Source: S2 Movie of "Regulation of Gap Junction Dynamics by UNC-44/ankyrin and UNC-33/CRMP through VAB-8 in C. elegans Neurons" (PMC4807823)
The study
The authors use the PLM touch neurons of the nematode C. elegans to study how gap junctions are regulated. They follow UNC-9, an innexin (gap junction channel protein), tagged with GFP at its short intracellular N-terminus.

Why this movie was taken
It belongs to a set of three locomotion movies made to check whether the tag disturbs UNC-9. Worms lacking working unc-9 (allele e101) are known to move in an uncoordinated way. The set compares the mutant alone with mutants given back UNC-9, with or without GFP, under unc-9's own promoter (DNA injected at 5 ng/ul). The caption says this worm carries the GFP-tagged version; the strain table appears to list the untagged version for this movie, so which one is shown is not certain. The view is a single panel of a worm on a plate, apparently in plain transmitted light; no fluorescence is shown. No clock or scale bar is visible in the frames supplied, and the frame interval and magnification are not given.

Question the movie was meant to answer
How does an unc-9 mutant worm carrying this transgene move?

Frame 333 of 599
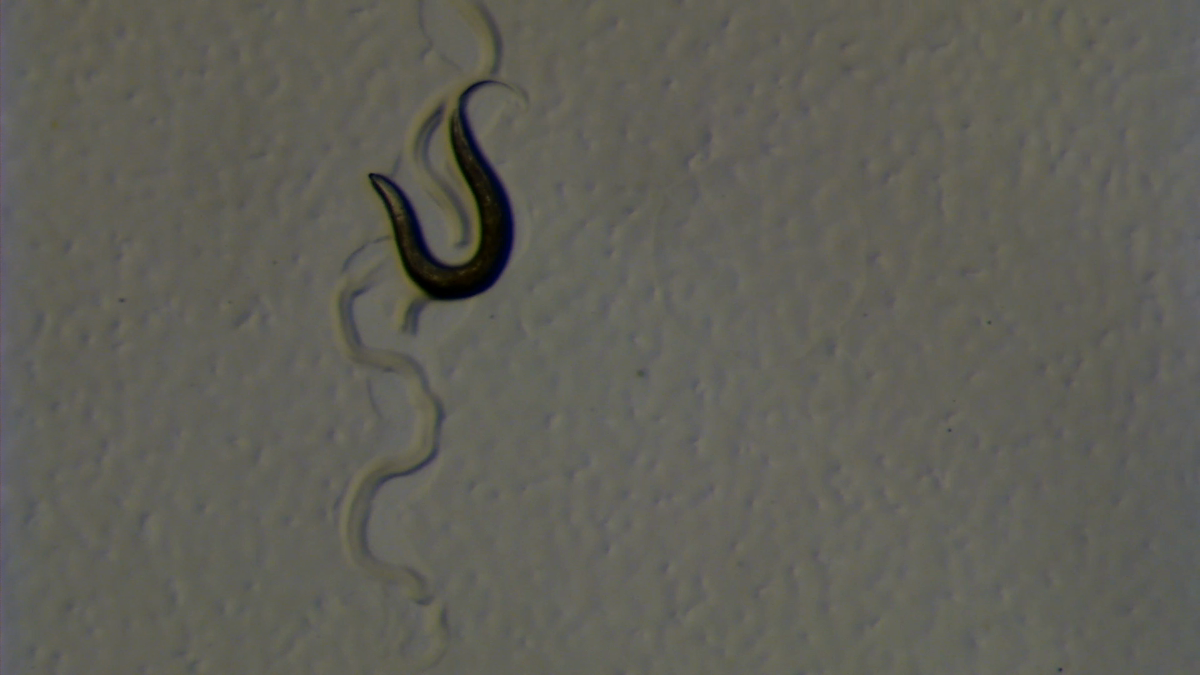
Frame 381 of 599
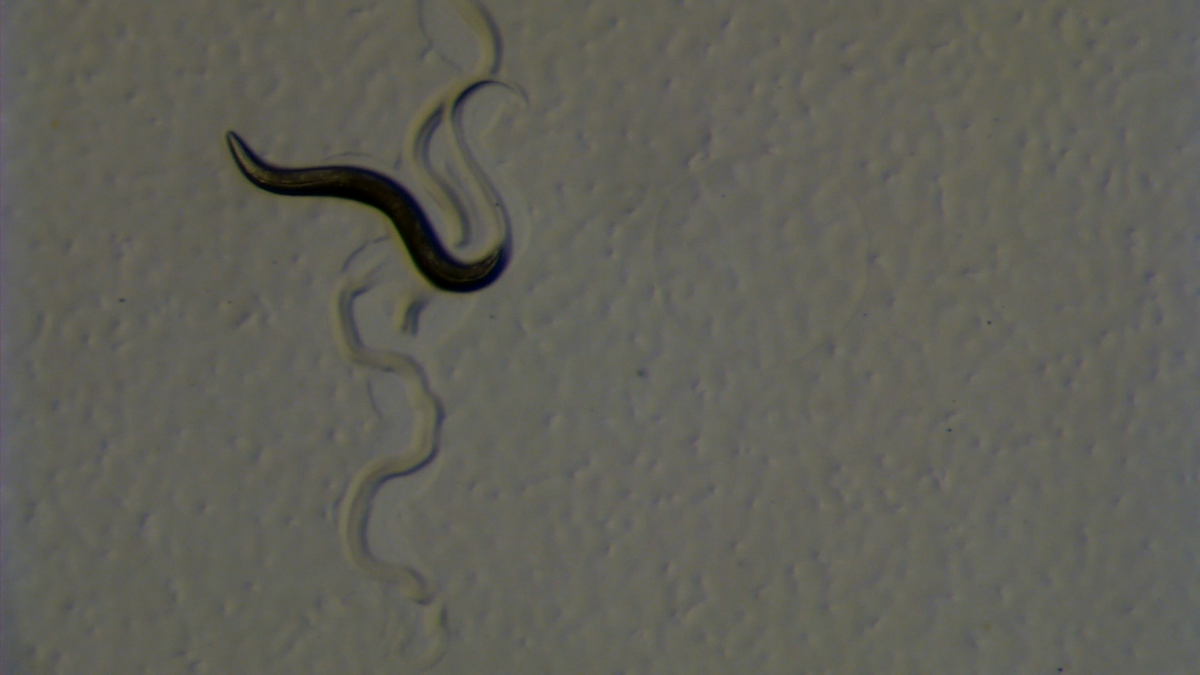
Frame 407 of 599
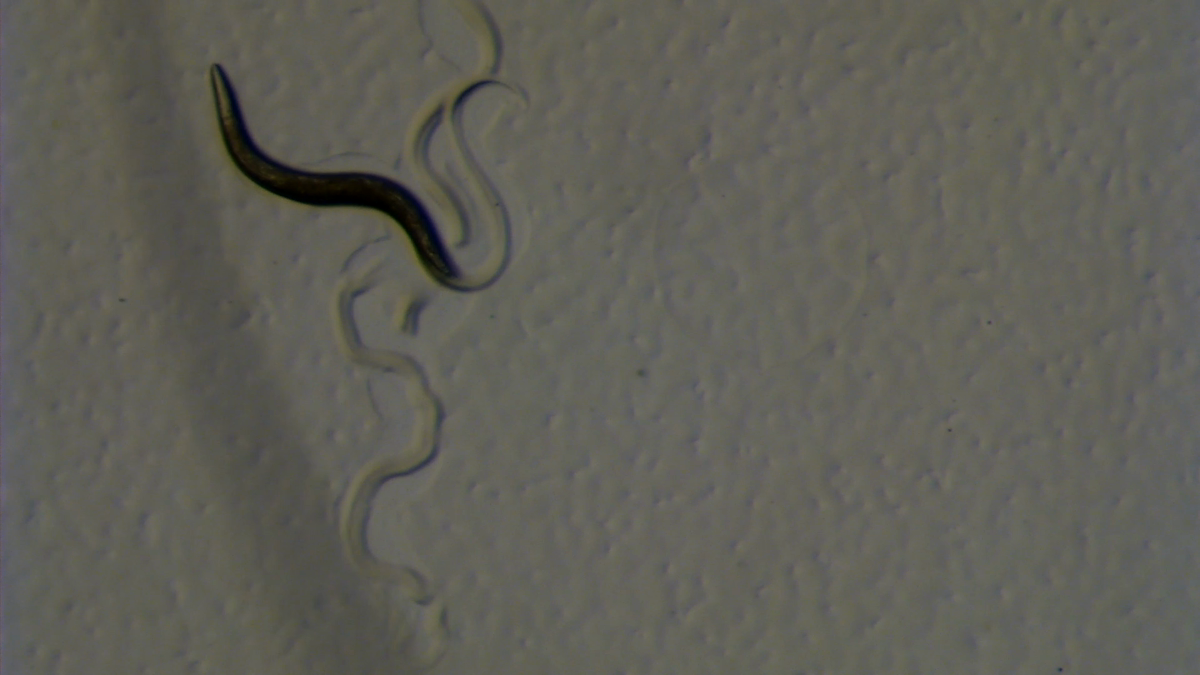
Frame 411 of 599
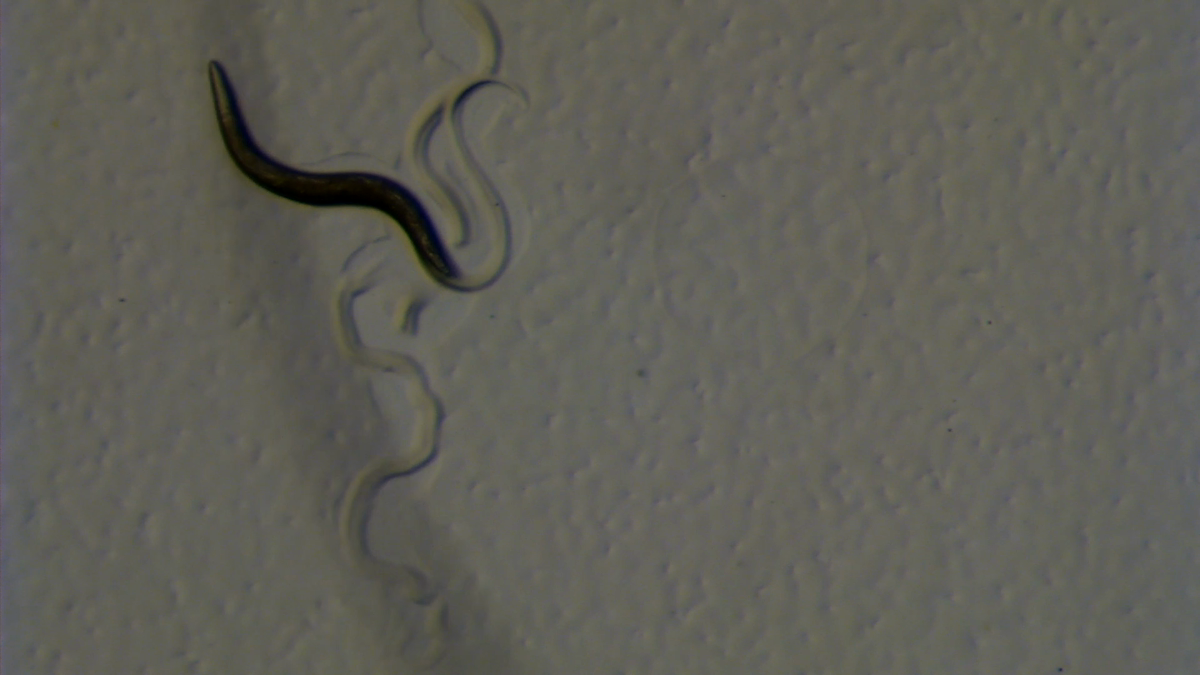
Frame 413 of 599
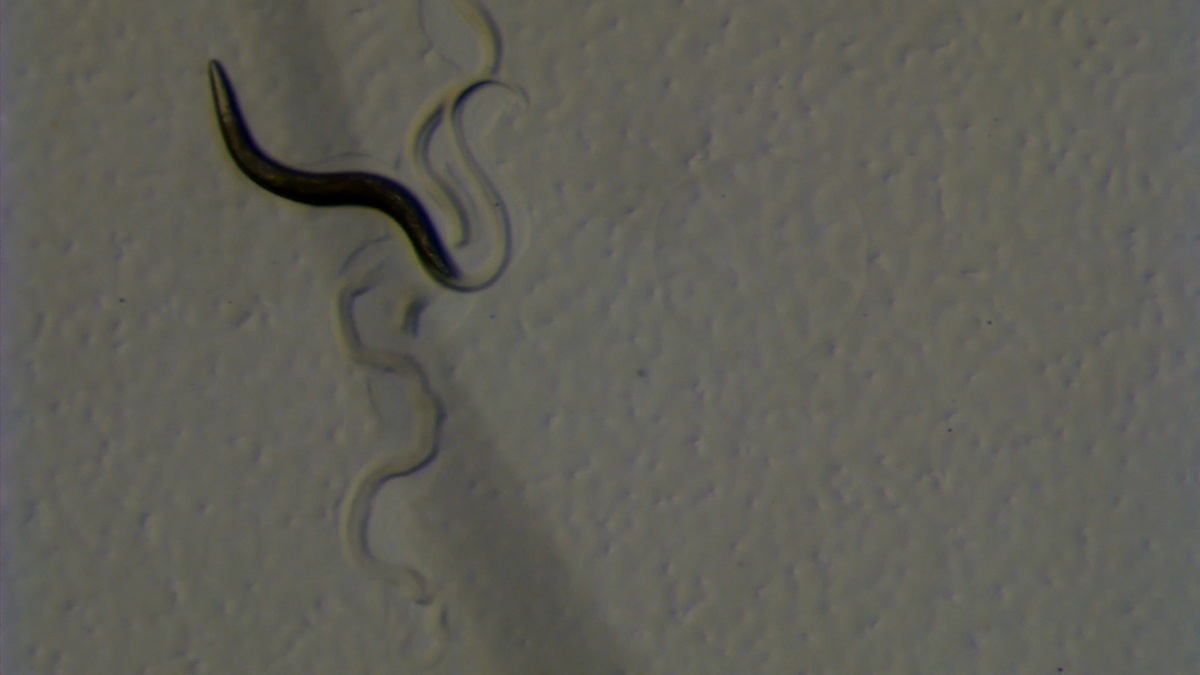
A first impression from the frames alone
The two escape-like turns bend toward opposite sides of the body, so they cannot both be ventral unless the worm rolled over. Following the body from tail to head, the U at 325-342 curves toward the worm's right as seen in this view, while the loop at 547-599 curves toward its left. The bends can be tracked between them: the tail bend at 479 is on the same side as the U, and the next half-wave at 513 forms the hook on the other side. No roll is apparent. It is known that C. elegans crawls lying on its side and that deep post-reversal turns are strongly biased to the ventral side. So one turn here was probably dorsal. My notes called the inner side 'probably ventral' each time, and both guesses cannot hold. The first turn may be only a large steering bend, or the second an abnormal coil. Weakened ventral bias from altered UNC-9 coupling is a guess.

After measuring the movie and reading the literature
Worm turned right once, then coiled left
After two touches to the front of its body one worm first swung its head into an open U on its right side and then wound into a tight coil on its left; a faint dent that stays on its left suggests it did not roll over, but which side is the belly is not proven and the two bends are not the same kind of movement.

A worm touched on the front of its body backs up and usually swings its head toward its belly to leave in a new direction. The belly side could not be seen directly in this movie, and the substitute mark failed in the S3 control, so dorsal or ventral remains inference.

The first reader noticed that two deep bends go to opposite sides. That is correct: 2 bends, 1 worm, 1 to each side. From tail to head, the U at frames 300-361 bends right, its peak moving from near the head tailward (13.0 rad per body length at 29% L at 321, at 88% by 391). The coil that closes the movie bends left (about -14 at 79-90% L in 521-551; a check, stills). The frames are continuous.

The reader treated them as two turns of one kind, and the movie says otherwise. The U begins at the head, stays open (head-tail distance at least 0.38 L) and becomes forward crawling after a heading change of about 95-100 deg. The coil begins at the tail while the worm still backs. The head bends left only from about 565, and the movie stops before the worm leaves. Only 1 of the 2 is a completed turn.

Did the worm roll? Body brightness cannot say: it follows the lighting. The outline can, weakly. A dent at about 55% L lies on the left in 20 of 22 time blocks. In locally straight frames it is -0.25 px before turn 1 and -0.39 px after, with nothing matching on the right. Against this, two blocks are contrary, the right side dips equally in 201-300, and the dent vanishes when that side is stretched. A roll is unlikely. If the dent is the vulva, turn 1 was dorsal and the coil ventral, at about 0.65.

S3 shows one closed, head-led left loop with no known belly side; S1 shows no turn. The paper mentions only rescue of uncoordination, and the strain table agrees with the caption.

In wild type, omega turns after touch were exclusively ventral (at least 250; PMC3614513), but 4 of 91 worms escaping heat left by a shallow dorsal bend (PMC5030097). An open, probably dorsal exit is a known minority outcome, though this one is deeper. Any effect of UNC-9 is untested: one turn in one worm cannot show it. A decisive test is higher magnification with a visible vulva and many touched worms of all four genotypes.

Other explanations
(These overlap and need not add to 1.)
(a) The worm rolled between the turns, so both bends are ventral: about 0.1. For: touch could roll a worm and the hair hides it at about 403-450. Against: the left dent lies on both sides of that gap; no roll seen in stills.
(b) Right is ventral, so turn 1 is an ordinary ventral turn and the coil is a dorsal tail-led backing wave: about 0.25. For: touch-evoked omega turns were exclusively ventral in at least 250 turns (PMC3614513), and the dent is weak. Against: the straight-frame dent is on the left only. Then the head joining the coil on the left would be the unusual part.
(c) Weakened ventral bias through altered UNC-9 coupling: about 0.08, untestable here. For: rescue from an extrachromosomal array can be partial or mosaic (established knowledge); an UNC-9::GFP rescue elsewhere left bouts of spastic kinking (PMC2694797). Against: one completed turn in one worm, no wild-type movie, S3 turn has no known side.
(d) The coil is residual unc-9 uncoordination: about 0.2. For: it begins as an unusually deep tail bend. Against: the S1 mutant worm moves little and does not coil, and backing waves here travel smoothly on both sides.

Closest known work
PMC5030097 (nearest; passages read): heat-evoked escape, N=91; four worms reoriented dorsally by a shallow bend without an omega; deep delta turns also go through the ventral side. Same: minority dorsal exit. Differs: stimulus, one turn per worm. Left as new: at most one probable, deeper dorsal exit followed by a coil on the other side in one touched worm of this strain.
PMC3614513 (passages read): after anterior touch, omega turns (>90 deg turn by the first forward head swing) were exclusively ventral, n>=250; wild-type closed in 86%. Same: gentle anterior touch, backing, turn. Differs: here the first turn is open and probably on the other side.
PMC2694797 (passages read): unc-7/unc-9 kinking; partial rescue by UNC-9::GFP with bouts of spastic kinking. No turn side seen in the passages read.
PMC6062986, PMC11326294/PMC13246447 and PMC10617738: search openings only, not opened.

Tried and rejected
Light versus dark halves of the body as a belly marker: looked fixed to the worm's right in every window, but a fit against local body direction shows it follows image direction, with an unstable constant, and in S3 it swaps body side when the worm changes direction (whose head label is exchanged in 245-474; corrected). Rejected as lighting. Outline dent in S1 and S3: no consistent one-sided mark. Vulva by eye in enlarged frames: not recognisable. First centreline script gave no output and was rewritten.

